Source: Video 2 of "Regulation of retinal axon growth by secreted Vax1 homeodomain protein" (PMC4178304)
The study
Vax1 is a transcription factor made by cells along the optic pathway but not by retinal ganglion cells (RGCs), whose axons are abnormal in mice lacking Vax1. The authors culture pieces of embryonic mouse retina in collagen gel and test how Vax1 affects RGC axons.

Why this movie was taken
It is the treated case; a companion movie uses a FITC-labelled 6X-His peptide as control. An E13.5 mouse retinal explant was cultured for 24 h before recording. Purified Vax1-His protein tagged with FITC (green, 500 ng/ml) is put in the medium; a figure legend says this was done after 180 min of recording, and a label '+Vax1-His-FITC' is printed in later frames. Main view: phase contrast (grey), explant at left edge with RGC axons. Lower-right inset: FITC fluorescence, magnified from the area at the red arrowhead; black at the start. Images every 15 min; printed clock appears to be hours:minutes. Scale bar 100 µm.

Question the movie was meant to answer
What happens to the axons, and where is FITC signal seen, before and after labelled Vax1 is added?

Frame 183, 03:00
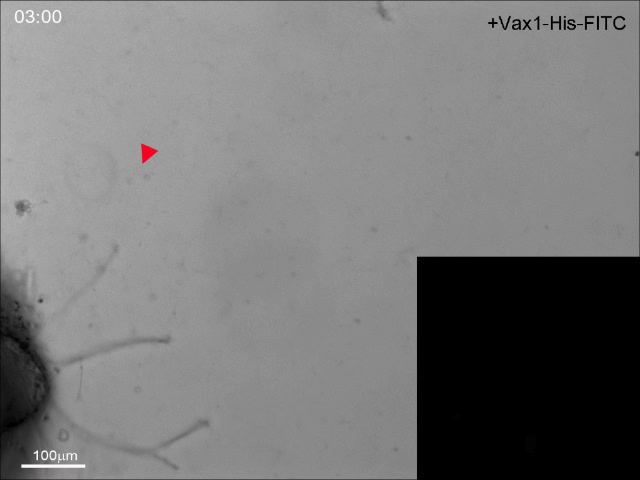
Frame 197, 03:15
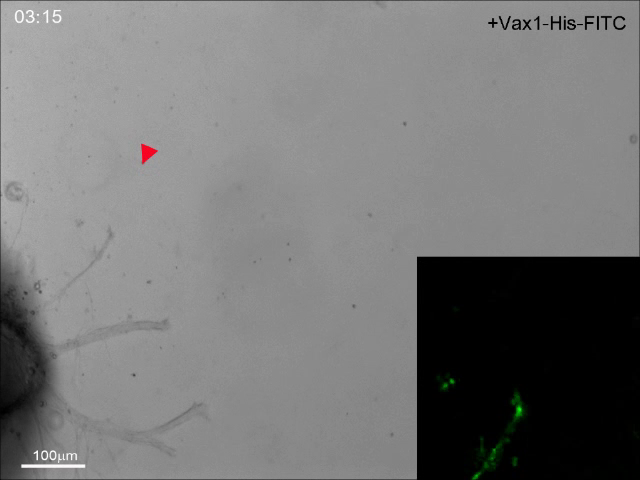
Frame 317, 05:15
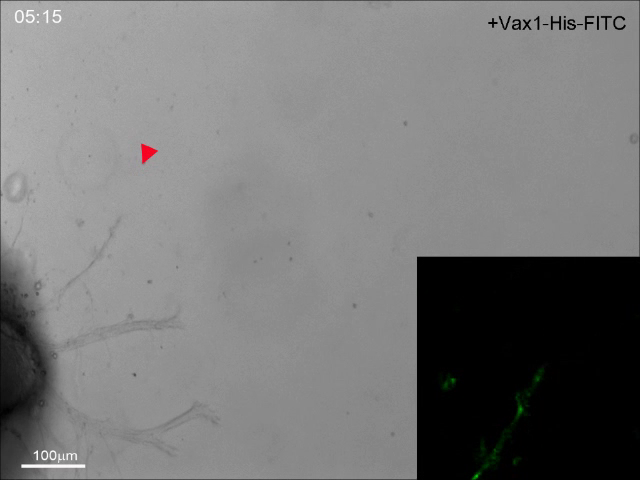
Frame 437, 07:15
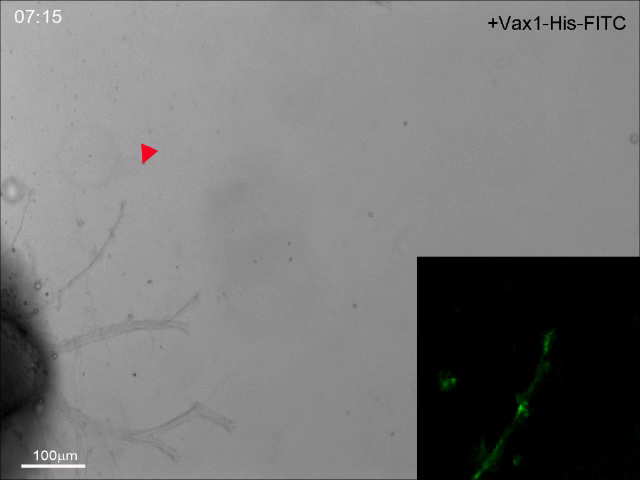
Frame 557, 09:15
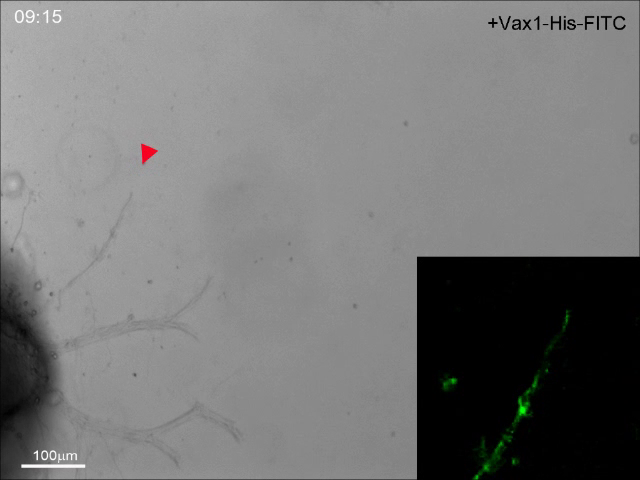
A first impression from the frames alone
Three axon fronts each keep a swelling, split or kink near the place their tips had reached when Vax1 was added. Seen: at 03:15 three fronts have tips at positions that later become lasting landmarks. The upper axon keeps its swelling and Vax1 spot there. The middle bundle splits within roughly 5-10 µm of its tip position at addition. The upper branch of the lower fork bends there through roughly 70 degrees and keeps the kink to the end, which the notes do not describe. Inference: the addition may have made growth cones pause, spread and choose a new heading or separate, so Vax1 might reset steering as well as speed. The handling step itself (flow, temperature, gel distortion, the shift and refocus at 03:15) could do the same. The tip of the lower branch already looks slightly flattened around 02:00-03:00, so its turn may have begun earlier. The control axons hardly grew, so they cannot show whether new growth turns.

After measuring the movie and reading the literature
Axon kinks and bulbs formed before Vax1
In the one Vax1-treated film, two of three lasting marks on growing retinal axons (a bulb and a bend) were already present one to three hours before the protein was added, and the third (a split) had a faint start in the last image before the protein was seen, so the film does not show that Vax1 resets steering.

First the missing test: no film adds plain medium or control peptide to explants that are already growing (0 of 2 controls), so the cause of any turn here is untested.

The first reader saw three fronts of one retinal explant keep a bulb, a split and a bend where their tips stood when labelled Vax1 was added, and asked whether the protein makes growth cones pause and choose new headings. The places are roughly right (3 of 3). The timing is not: 2 of 3 landmarks are older than the addition.

I averaged the film to its 58 time points and registered the jump at addition; two debris particles and a swelling shift by the same (-4,-14) pixels.

The upper axon's bulb is a stalled tip. It stays within about 8 µm from 00:15 to the end, and new growth leaves it at about 04:45, some 90 minutes after addition. Fluorescence marks a swelling that already existed, a second older swelling and the shaft.

The lower branch had bent by 01:30; at 02:00 its apex is at (200,421), its tip is about 20 µm further on and the turn is 39 degrees. The apex ends within about 2 pixels. This meets the reader's own refutation criterion. The angle is less settled: following the dark ridge it stays mostly 34-49 degrees after addition, but the centre of the whole bundle jumps from 47 to 80 degrees at 03:15 and ends at 57. The refocus in that interval reveals a new lower edge, so real steepening cannot be judged.

The middle bundle is the case left open. Its vertex settles 0-5 µm from the 03:00 tip and the prongs separate by 05:15-05:45. A faint upward tick is present in the single 03:00 image, while the inset is still black. The front moves at 10.7±0.9 µm/h before and 9.9±0.5 after; the hours just around addition (13.3±2.3, 8.9±1.3) leave room for a mild slowing.

A simple reading, which is inference, is that slow or stalled fronts cannot be far from whatever they made in the preceding hours. A hooked tip exists before any peptide in 1 of 2 control films. Later bends in this film are not tied to the moment of addition, although Vax1 was still present.

The paper plots length and shows uptake; the passages I read do not time these landmarks, and its model says Vax1 probably does not set direction at the midline. The nearest paper I opened shows explant bundles unzippering by adhesion and tension. What remains new is a hint from one bundle.

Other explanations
(1) Vax1 made growth cones pause, spread and re-steer at addition: about 3%. For: 3 of 3 landmarks near the tips; slight slowing of one front. Against: 2 of 3 precede addition; the upper axon was already stalled and later restarted.
(2) Vax1 opened or steepened a fork or bend already begun: about 6%. For: split separates after 03:15; centroid turn 57 deg at the end against 28-47 before. Against: refocus in the same interval; weak spur at 03:00; one bundle each; the paper says Vax1 enhances fasciculation.
(3) Handling, flow or gel distortion did the same: about 4%. For: shift and refocus at 03:15. Against: bulb and bend precede it; three static features shift alike. It cannot be separated from (2).
(4) Pure focus illusion: about 2%. Refocus clearly changes apparent width and angle, but the bend is seen in the earlier focus and the split lasts for hours.

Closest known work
PMC5478281 (opened, passages): nearest. Axon bundles from mouse olfactory explants zipper and unzipper, set by adhesion against tension. Same: a Y-vertex in explant bundles that shifts with time. Differs: planar substrate, axon shafts rather than advancing fronts, no Vax1.
PMC4178304 (opened, passages): same film; growth and uptake, not landmarks.
PMC3549987 (opened, passages): growth-cone bifurcation makes branches; single zebrafish motor axons in vivo.
PMC9981622 (opened, passages): later Vax1 transfer mutant; explant axon length before and after Vax1; no turn or split scoring in the passages seen.
PMC4870373 (abstract only): larger growth cones grow more slowly, Aplysia.
PMC4366559 (abstract only): Engrailed transfer and the visual system.
Left as new: only an untested hint that one incipient fork opened after Vax1. Work on paused growth cones marking branch sites is recalled; two searches did not return it, so it is not used as a test.

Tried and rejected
Gel shift as the cause: three static features move alike. Pause at addition: no lasting stop in the middle front; mild slowing not excluded. Bend only after addition: rejected, seen from 01:30 by two measures and by eye. Bend steepening at addition: not resolved, because the ridge and centroid measures disagree across the refocus (34-49 against 65-85 deg). My earlier statements were tightened: pre-addition turn is 28-40 deg by ridge, not 31-40; late bends occur with Vax1 still present; the spur is weak. Limits: upper tip trace unreliable after about 11:15; middle front trace not used after 06:00; fit errors ignore serial correlation and 1-px rounding.

